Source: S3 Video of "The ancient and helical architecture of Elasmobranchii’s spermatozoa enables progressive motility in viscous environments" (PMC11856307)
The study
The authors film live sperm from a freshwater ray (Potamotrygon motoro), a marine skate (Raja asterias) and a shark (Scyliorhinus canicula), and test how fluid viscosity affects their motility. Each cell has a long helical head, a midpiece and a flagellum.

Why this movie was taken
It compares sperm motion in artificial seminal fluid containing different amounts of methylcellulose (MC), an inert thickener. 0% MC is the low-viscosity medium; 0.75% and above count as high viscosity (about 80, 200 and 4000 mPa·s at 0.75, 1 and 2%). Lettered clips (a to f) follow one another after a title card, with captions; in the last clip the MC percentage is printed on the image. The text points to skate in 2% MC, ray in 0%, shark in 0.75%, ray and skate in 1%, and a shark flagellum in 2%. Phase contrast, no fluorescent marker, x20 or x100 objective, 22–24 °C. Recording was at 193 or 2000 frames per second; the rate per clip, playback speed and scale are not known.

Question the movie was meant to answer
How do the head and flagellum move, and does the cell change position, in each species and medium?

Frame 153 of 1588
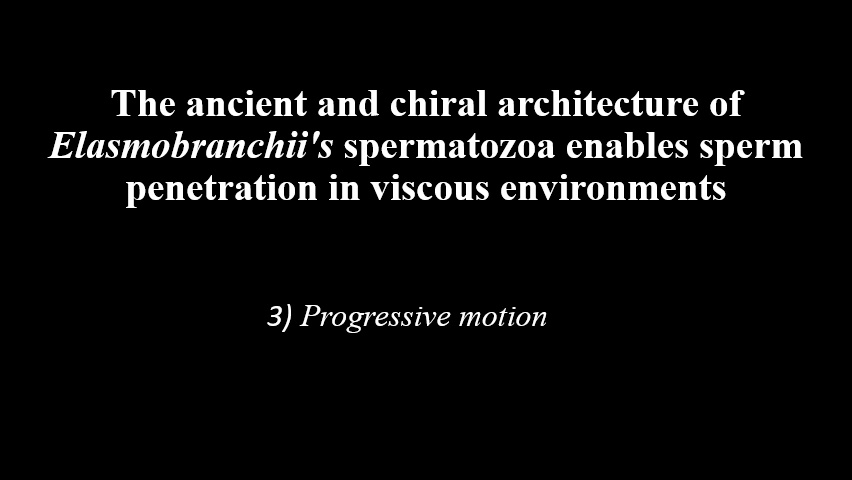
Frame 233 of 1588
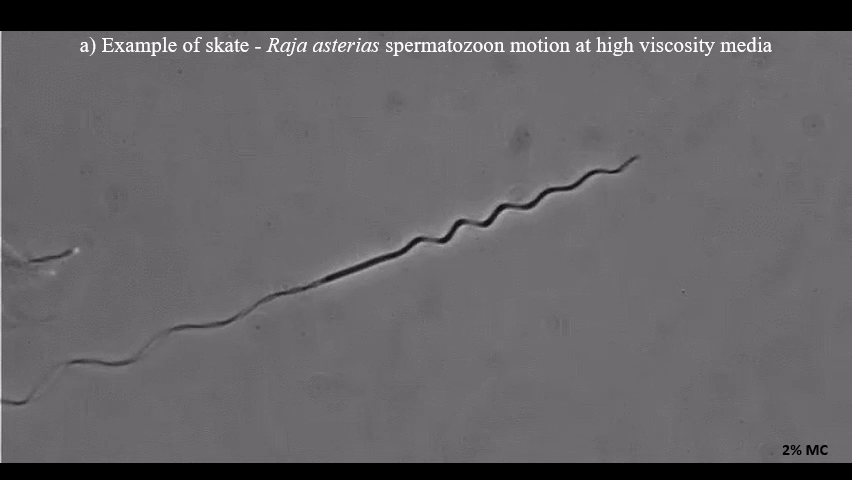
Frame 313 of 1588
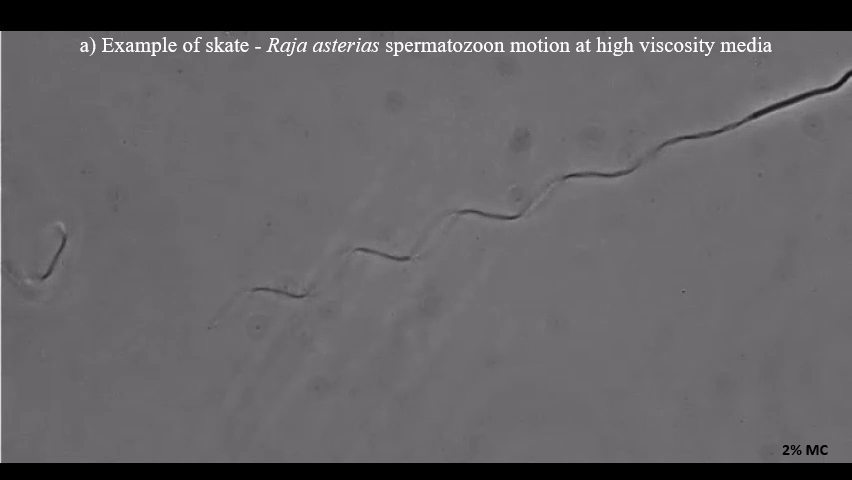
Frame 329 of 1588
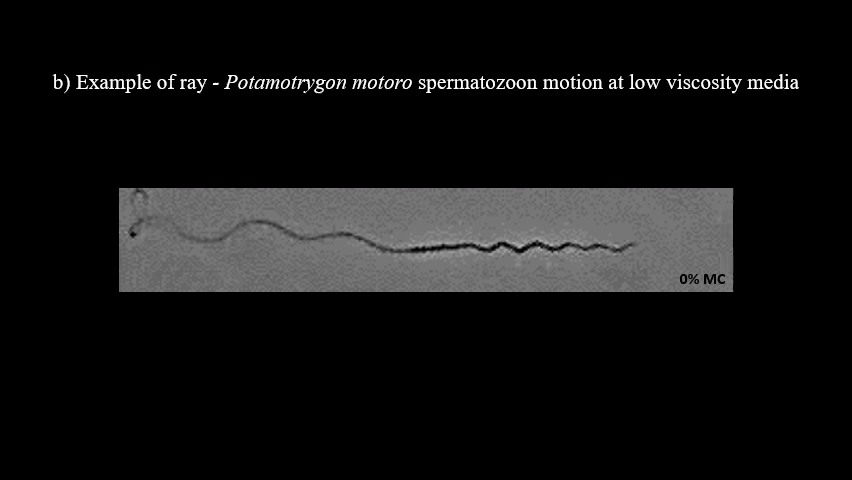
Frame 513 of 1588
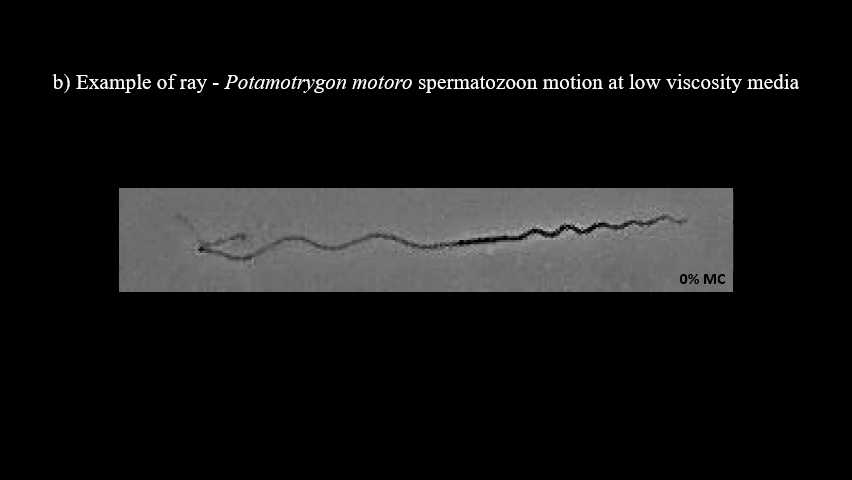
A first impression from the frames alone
Two screws of different pitch, head and flagellum, both appear almost locked to the medium. Seen: the flagellar bends at frames 233, 270 and 313 lie at nearly the same places in the field while the cell slides through them, and the head's turns also stay nearly fixed in the medium. The flagellar wavelength is clearly more than twice the head pitch. Inference: if neither slips, the head must turn more than twice for each flagellar wave the cell passes, so the cell cannot be spinning as one rigid corkscrew. An active bending wave must run in the body frame at a rate different from the roll. Torque balance without a rotary bearing would favour a flagellar wave of opposite rotation to the body roll, and hence perhaps opposite handedness to the head helix if both give thrust. Caveat: whole waves or turns could be missed between sampled frames.

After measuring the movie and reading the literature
Skate sperm: head screw and tail barely slip
In one skate sperm in very thick fluid, head turns and tail bends stay almost fixed in the fluid as the cell slides through them, the head turning about 2.4 times per tail wave; that the tail coils opposite to the head is likely but unproven.

A skate sperm in 2% methylcellulose moves like a bolt following its own thread. With the frames straightened along its track, head turns and tail bends stay almost fixed while the cell slides through them. In this one cell all 18 head-crest tracks drift slightly backward (about 10% slip), as do 11 of 12 tail bends (about 4%). Something must slip to give thrust, so small backward drift is expected.

Every third frame was decoded, so missed turns had to be checked. A finely sampled strip of another skate cell in 2% gives 9% head slip, and the paper's speed, pitch and head frequency give about 10%. Missed turns are unlikely.

The claim does not extend to the tail in general. In the strip cell it slips 30%; the paper's medians imply about 41%. Clip a's head turns about 2.4 times per tail wave, but the strip cell's only about 1.1 and the paper's medians give about 1.3. So 'both nearly locked' and 'more than two turns per wave' each hold in 1 of 2 skate cells in 2%. Head slip is higher in thinner media: 68 and 52% at 0.75 and 1% in skate; 66, 50 and 27% at 0.75, 1 and 2% in ray (one cell each).

The hand of the tail wave is untested: no calibrated depth exists in these files. I infer that it is opposite to the left-handed head (about 0.6). A simple drag calculation gives head and tail torques of the same sign if the hands match, and largely cancelling torques if they are opposite; but some torque remains and force does not balance at ordinary drag ratios. Human sperm work links the hand of the beat to the sense of head rotation. Focus contrast reverses between head and tail in 4 of 7 cells, has the same sign in one (ray 1%) and is undecided in two. In clip a, width and normalised sharpness do not show the reversal, so a thick head and thin tail may simply image differently.

Much is already in the paper. S1 Fig draws the nearly stationary head and tail lines, Fig 5 gives both rates, Fig 7 plots only their sum, and the text describes screwing. Slip, its fall with methylcellulose, and the hand of the wave were not found in what I read. Leptospira offers a close physical parallel. The two-helix ray study (Wang et al.) could not be opened, so novelty remains uncertain. Holographic imaging of one cell would decide the handedness.

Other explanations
1. Missed whole turns. Against: strip cell 9%, paper about 10%. About 0.03.
2. One rigid corkscrew. For: 'sometimes almost identical' frequencies; 2% strip cell about 1.1 turns per wave. Against in clip a: about 2.4. About 0.03 for clip a; not excluded by rate in the strip cell.
3. Tail wave of the SAME hand. For: head and columns both described as left-handed; the columns are visibly twisted in Fig 2E (ray); ray 1% focus sign; width and normalised sharpness in clip a. Against: torque calculation, contrast reversal in 4 of 7. About 0.2.
4. Nearly planar tail wave. For: single view. Against: alternate tail segments fade throughout clip a (contrast 25 versus 5); it would not balance head roll. About 0.1.
5. Glass nearby takes up part of the torque. Untested. About 0.1.
6. Drift, repeated frames, compression. Against: background marks hold still; only frames 316-325 are frozen. Below 0.02.

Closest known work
PMC11856307 (source, opened): nearest. S1 Fig shows near-stationary head turns and tail waves; Fig 5 gives both rates. New beyond it: slip values, their fall with MC, and the question of opposite hands.
PMC8837006 (Leptospira review, passages opened): same physics. Advance per body turn is about 30% of the pitch in water-based solution, contrasted with gel-like methylcellulose; counter-torque and two rotation rates. Differs: bacterium, internal flagella.
PMC10729817 (human sperm, passages opened): hand of the flagellar beat sets the sense of head rotation. Differs: no helical head, no slip.
Wang et al. (source's reference 14, dual helical propulsion in two rays): NOT opened, not found in PMC searches; known only through the source. It may already cover two helices with different rates or hands.
Avian and amphibian helical sperm work: not found in the open set.

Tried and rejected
First automatic tip and junction detection failed; tip speed was refitted over frames 232-271, and the noisy junction track gives 5.4. Width and normalised sharpness as focus measures did not support the contrast reversal. Ray tail wavelengths by autocorrelation were unusable, so turns per wave are not given for the ray. Block averaging left skate 2% and ray 2% focus signs undecided and ray 1% against. The drag calculation is a crude local model and does not balance force at drag ratios 2-10. S2 and S4 viewed, not tracked. Shark head slip was not measured.

